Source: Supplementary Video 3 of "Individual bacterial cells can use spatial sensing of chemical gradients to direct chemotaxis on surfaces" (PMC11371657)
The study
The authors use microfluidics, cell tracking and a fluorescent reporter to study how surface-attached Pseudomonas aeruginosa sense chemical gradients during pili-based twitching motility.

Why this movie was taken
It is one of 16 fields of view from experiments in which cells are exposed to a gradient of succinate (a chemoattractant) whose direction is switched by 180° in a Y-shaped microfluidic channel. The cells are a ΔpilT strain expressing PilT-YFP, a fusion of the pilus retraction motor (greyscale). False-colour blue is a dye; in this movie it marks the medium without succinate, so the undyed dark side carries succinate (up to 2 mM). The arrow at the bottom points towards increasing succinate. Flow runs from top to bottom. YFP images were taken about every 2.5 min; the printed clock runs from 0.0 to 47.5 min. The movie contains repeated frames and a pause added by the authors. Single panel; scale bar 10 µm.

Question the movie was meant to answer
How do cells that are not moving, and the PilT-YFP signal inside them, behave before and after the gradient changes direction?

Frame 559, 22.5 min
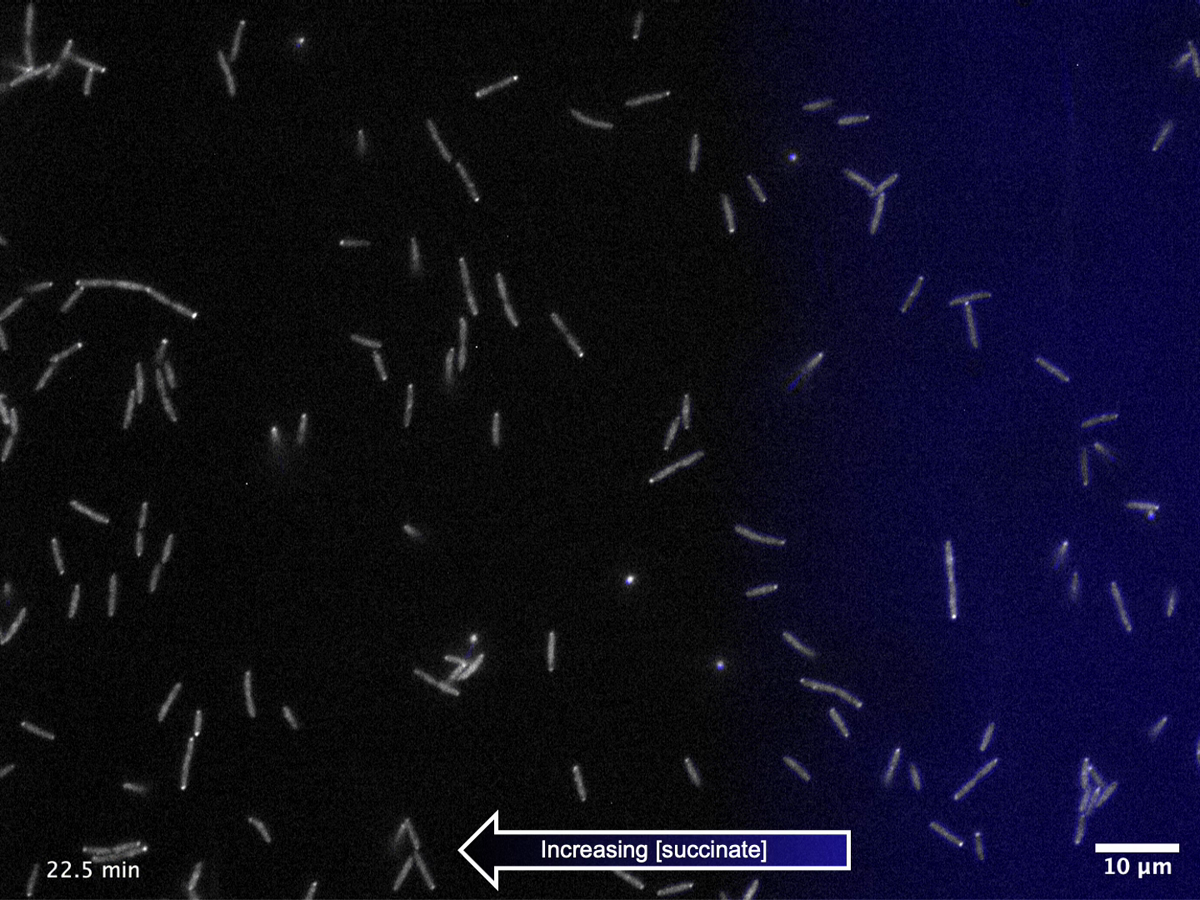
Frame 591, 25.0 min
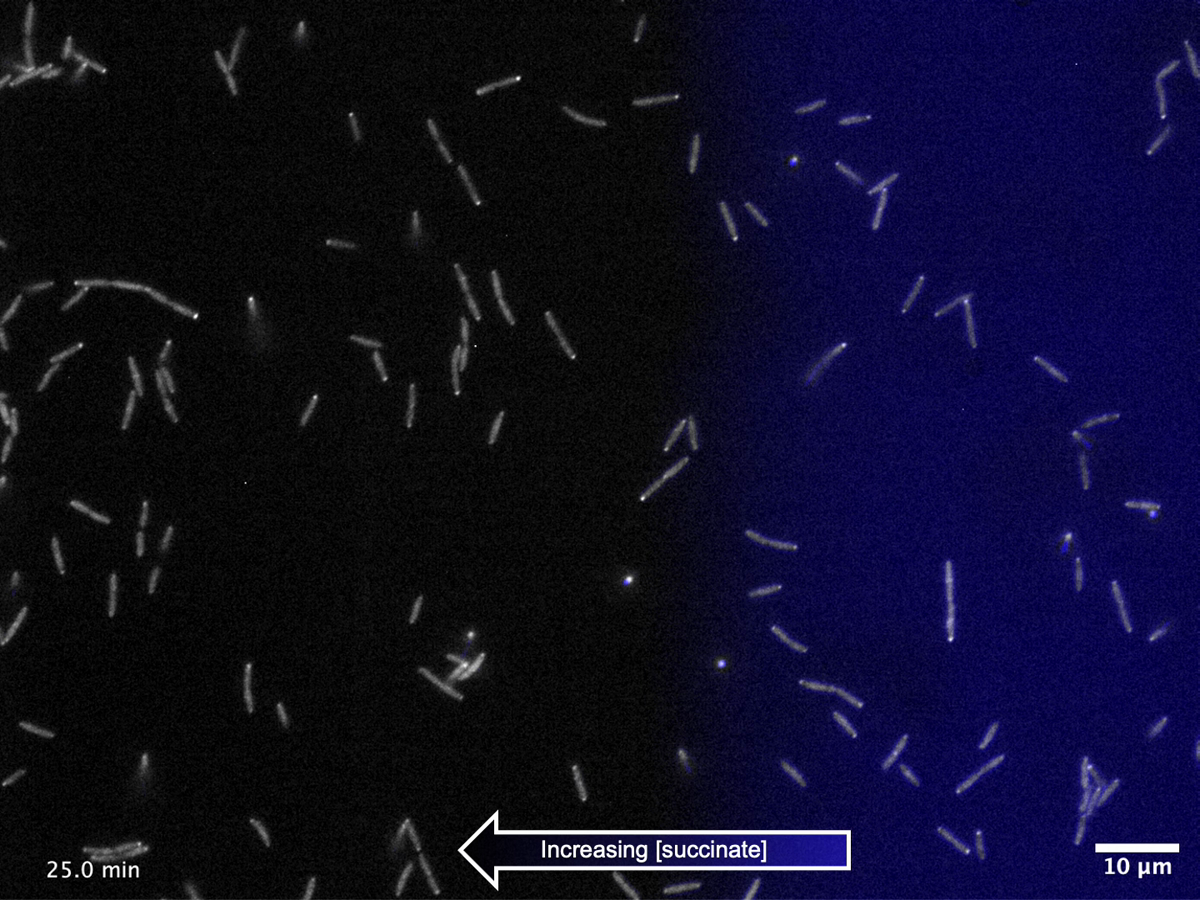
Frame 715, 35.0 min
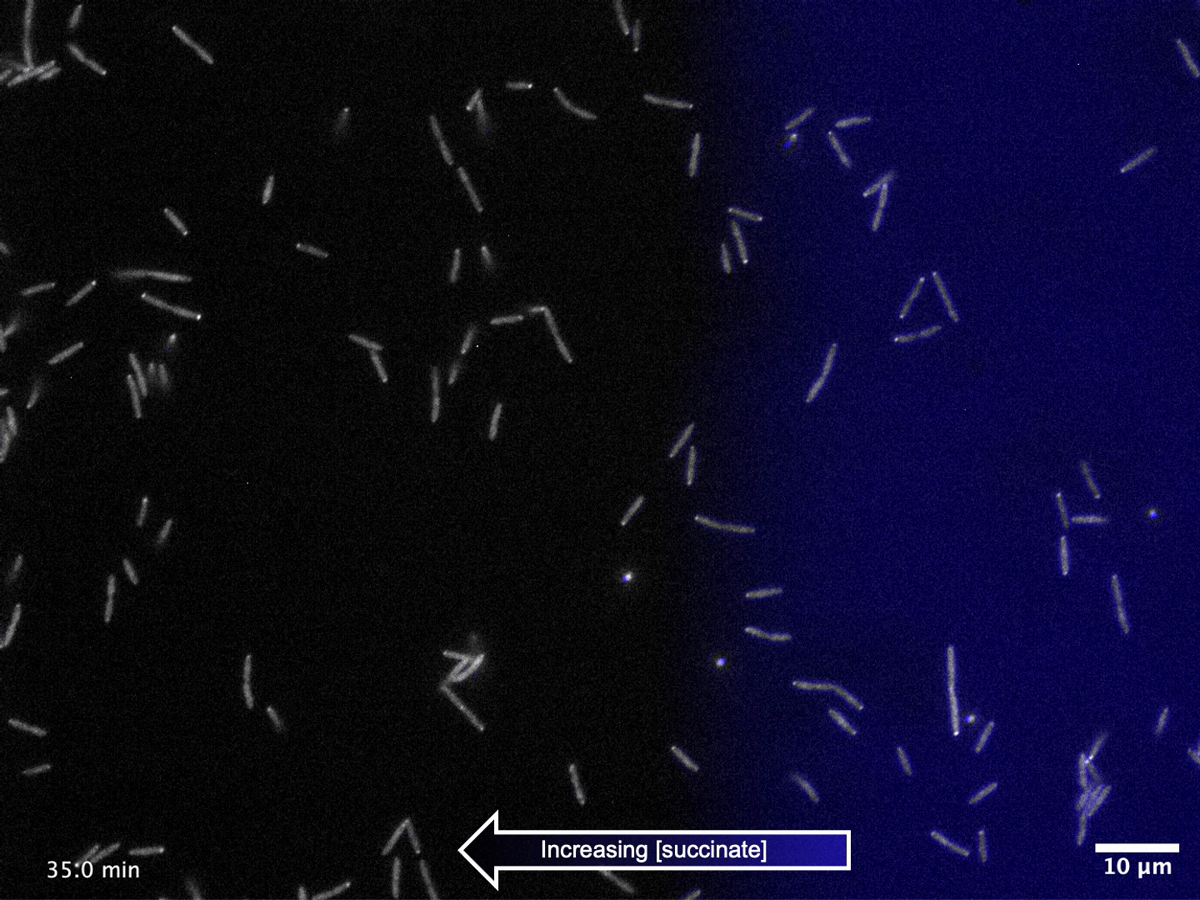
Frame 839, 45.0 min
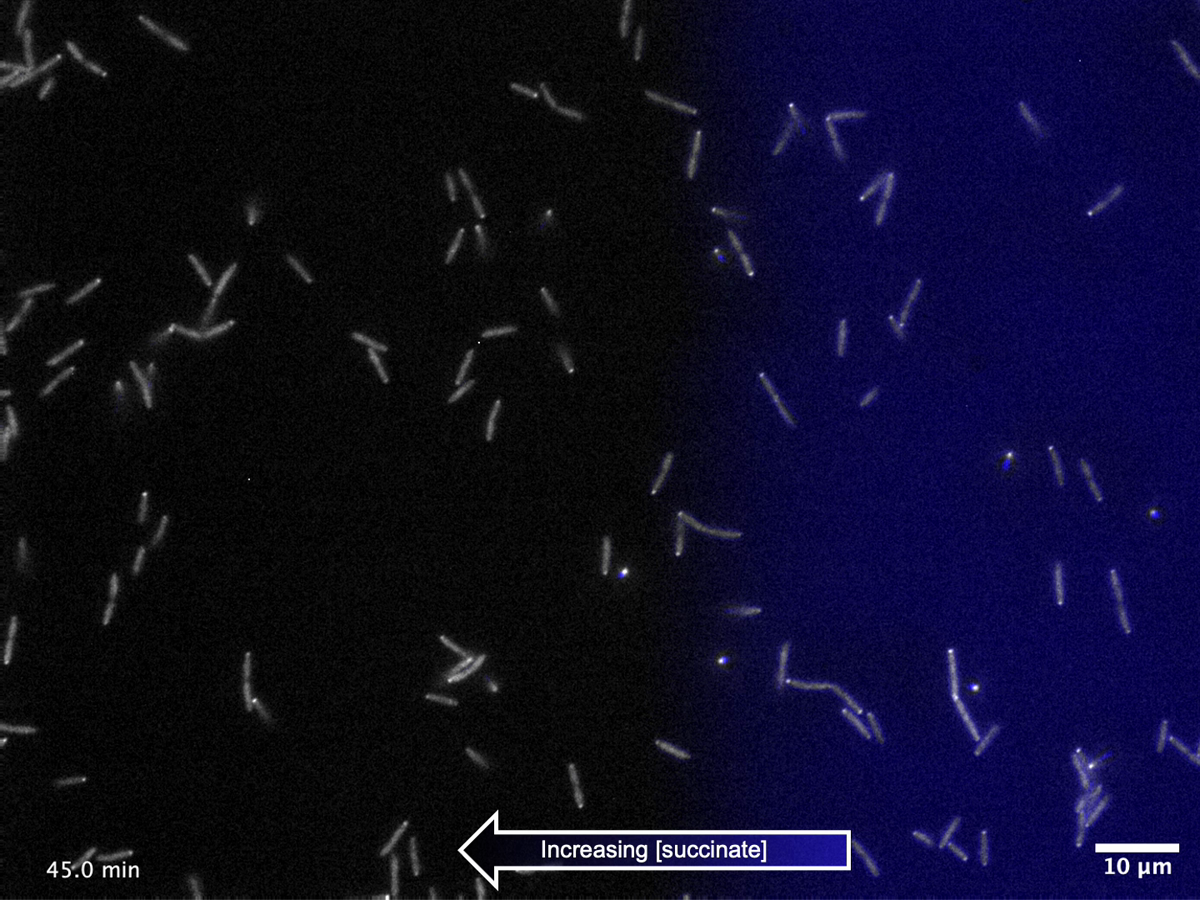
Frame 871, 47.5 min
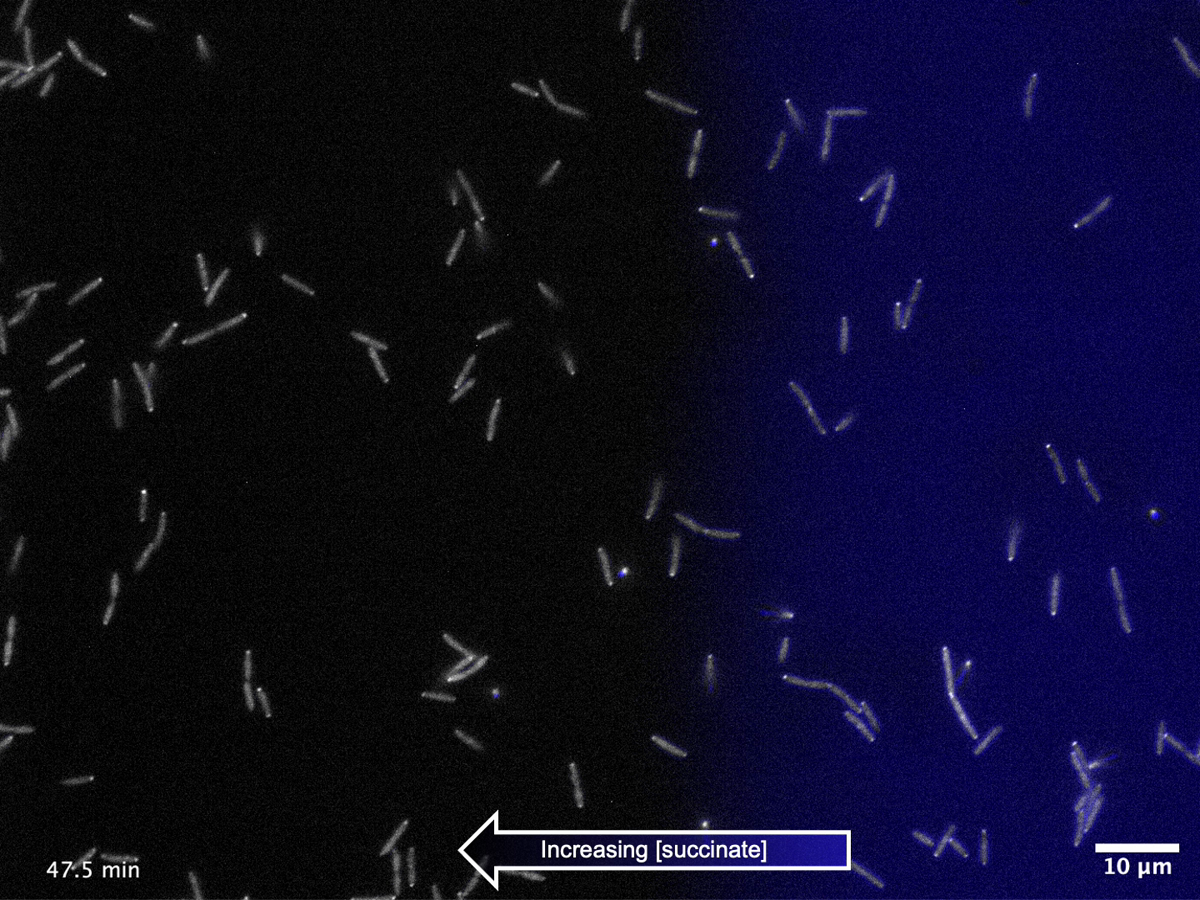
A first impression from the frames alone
PilT repolarises on the low-succinate side, even well outside the visible mixing zone, but no shift is evident on the far high-succinate side. Seen in frames: several marked rods on the side losing succinate lie clearly beyond the dye transition, including one in the tight cluster near the far edge, where the dye looks almost uniform. Earlier counts show the bias reversing on this side but no such shift on the far succinate-rich side. Established knowledge: in a diffusive mixing zone the absolute gradient falls away on both sides, but the relative gradient stays substantial in the low-concentration tail, and a dye can spread differently from succinate. Inference: cells may read relative rather than absolute differences, or the receptors may saturate near 2 mM. An alternative is that falling succinate itself promotes switching, although a marked cluster rod on the gaining side argues that this is not required.

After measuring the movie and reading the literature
Flipped gradient re-aims cells mostly where food falls
When a food gradient is flipped, resting bacteria just inside the newly food-poor side move their pilus motor protein to the end facing the food more than those on the food-rich side, as the paper already reports, but whether this extends well beyond the visible gradient rests on hand-marked cells in two of the six fields examined.

The observation holds for where the marked cells are; its extension into a far, apparently gradient-free region is not established.

When the succinate gradient is flipped, resting cells can move PilT-YFP to the pole facing the new high side. In Video 3 all eight marked cells do so correctly. Five are on the side losing succinate, 18 to 48 um from the midpoint, and three of those sit where dye is 97-99% of its edge value. The visible edge misleads, because the undyed side is clipped to zero.

I measured five further fields. Near the midpoint the asymmetry is solid. Tracked rods 8-30 um into the losing side shift towards succinate (+0.128, n=27); rods in the mirror band hardly do (+0.034, n=24). Marked events there are 16 per 157 cells against 7 per 149. Mirror positions have equal absolute gradients, so absolute gradient alone does not explain it.

Farther out the evidence conflicts. Beyond 30 um, marked events are 18 per 301 cells on the losing side and 2 per 225 on the gaining side, and 16 of 18 are correct. But the excess comes from two fields: without Videos 3 and 5, six events are seen and 5.53 expected. Nine of the 18 are in Video 5, where the dye front left the field and re-entered across these cells. Tracked far rods show no mean change (+0.024, n=27), and stationary rods no clear shift. After the switch far losing-side rods do have a higher pole bias than far gaining-side rods (difference 0.058, p=0.040), yet the change does not differ between sides (p=0.53). Some gaining-side bands even end pointing to the old high side.

The far region is probably not gradient-free. In one field, a fully dyed frame used as flat field shows a 1.9% to 0.9% dye shortfall from 30 to 42 um, which I infer to be 0.04 to 0.02 mM. Mechanism is untested: relative sensing, receptor saturation and a response to falling succinate cannot be separated here. The paper's uniform decrease left reversals unchanged, but was far slower than this switch.

The paper already reports 110 events with falling and 51 with rising succinate, stronger correct reversals at low concentration and the Weber or saturation explanation. Logarithmic sensing in swimmers and relative-steepness sensing in eukaryotes are known. What remains is a per-cell, distance-resolved view, whose far part is unproven.

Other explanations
1. Interface sweep: far losing cells briefly meet the steep part of the new gradient during the switch (about 50% as a contributor to far events). For: in Video 5 no dye is in view at the first post-switch frame, then the front enters from the losing side (x=770, 713, 705); that field gives 9 of 18 far events. Against: in Video 3 the front went 829 then 740, so no sweep of its far losing cells was seen, though 2.5 min gaps hide detail.
2. Falling succinate itself raises switching (about 35% as a contributor). For: loss of succinate and low concentration coincide. Against: a uniform fall cannot give direction, yet 16/16 events at 8-30 um were correct; the paper's uniform slow decrease left reversal rate unchanged (p=0.289), but its rate of change was far smaller than in the switch, so that control does not exclude it.
3. Population turnover rather than repolarisation makes the far all-rod shift (-0.014 to +0.073..+0.099) (about 50%). For: the shift shrinks in stationary rods and is absent in tracked ones. Against: authors' marked events are individual stationary cells, 16/18 correct.
4. Uneven cell numbers or chance for the far contrast (about 35%): outside Videos 3 and 5 events match cell numbers (6 vs 5.53).
5. Display clipping narrows the visible mixing zone: certain in Videos 3, 1 and 5, but it acts on the undyed side and does not create the dyed losing-side events.

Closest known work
PMC11371657 (source; opened in passages and 8 figures), nearest: same asymmetry and same Weber/saturation explanation. Left over: only the distance-resolved counts per cell, and the unproven far tail.
PMC12632253 (Pil-Chp review; opened in passages): describes the source result as spatial sensing; no far-tail analysis in the passages read.
PMC2851563 (E. coli model; opened in passages): drift follows d(ln L)/dx; logarithmic, but temporal and in swimmers.
PMC5085096 (eukaryotic sensing; opened in passages): signal follows relative steepness; spatial, but eukaryotic.
PMC9734745 (opened for three search terms, only a reference-list hit): no comparison made.
Oliveira et al. 2016 (founding twitching-chemotaxis paper): searched by title, not found, not checked.

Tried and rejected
Erf extrapolation of succinate in the far tail: conflicts with the 1-2% shortfall measured in Video 8. Visible dye edge as mixing zone: clipped in Videos 3, 1, 5. Frame-by-frame rod counts: replaced by track means and per-field tests. Pooled Fisher test for far events: replaced by a field-stratified test, which loses the effect without Videos 3 and 5. All-rod shift as evidence of repolarisation: not reproduced in stationary or tracked rods. Pre-switch low-side bias as evidence for concentration: not significant in stationary rods. 'Only the losing side shifts': difference-in-difference p=0.53. Limits: 32 of 48 markers had no matched isolated rod; a 25 px match can pick up neighbours in clusters; denominators are cell-area equivalents and include clusters; distance bands were chosen by me.

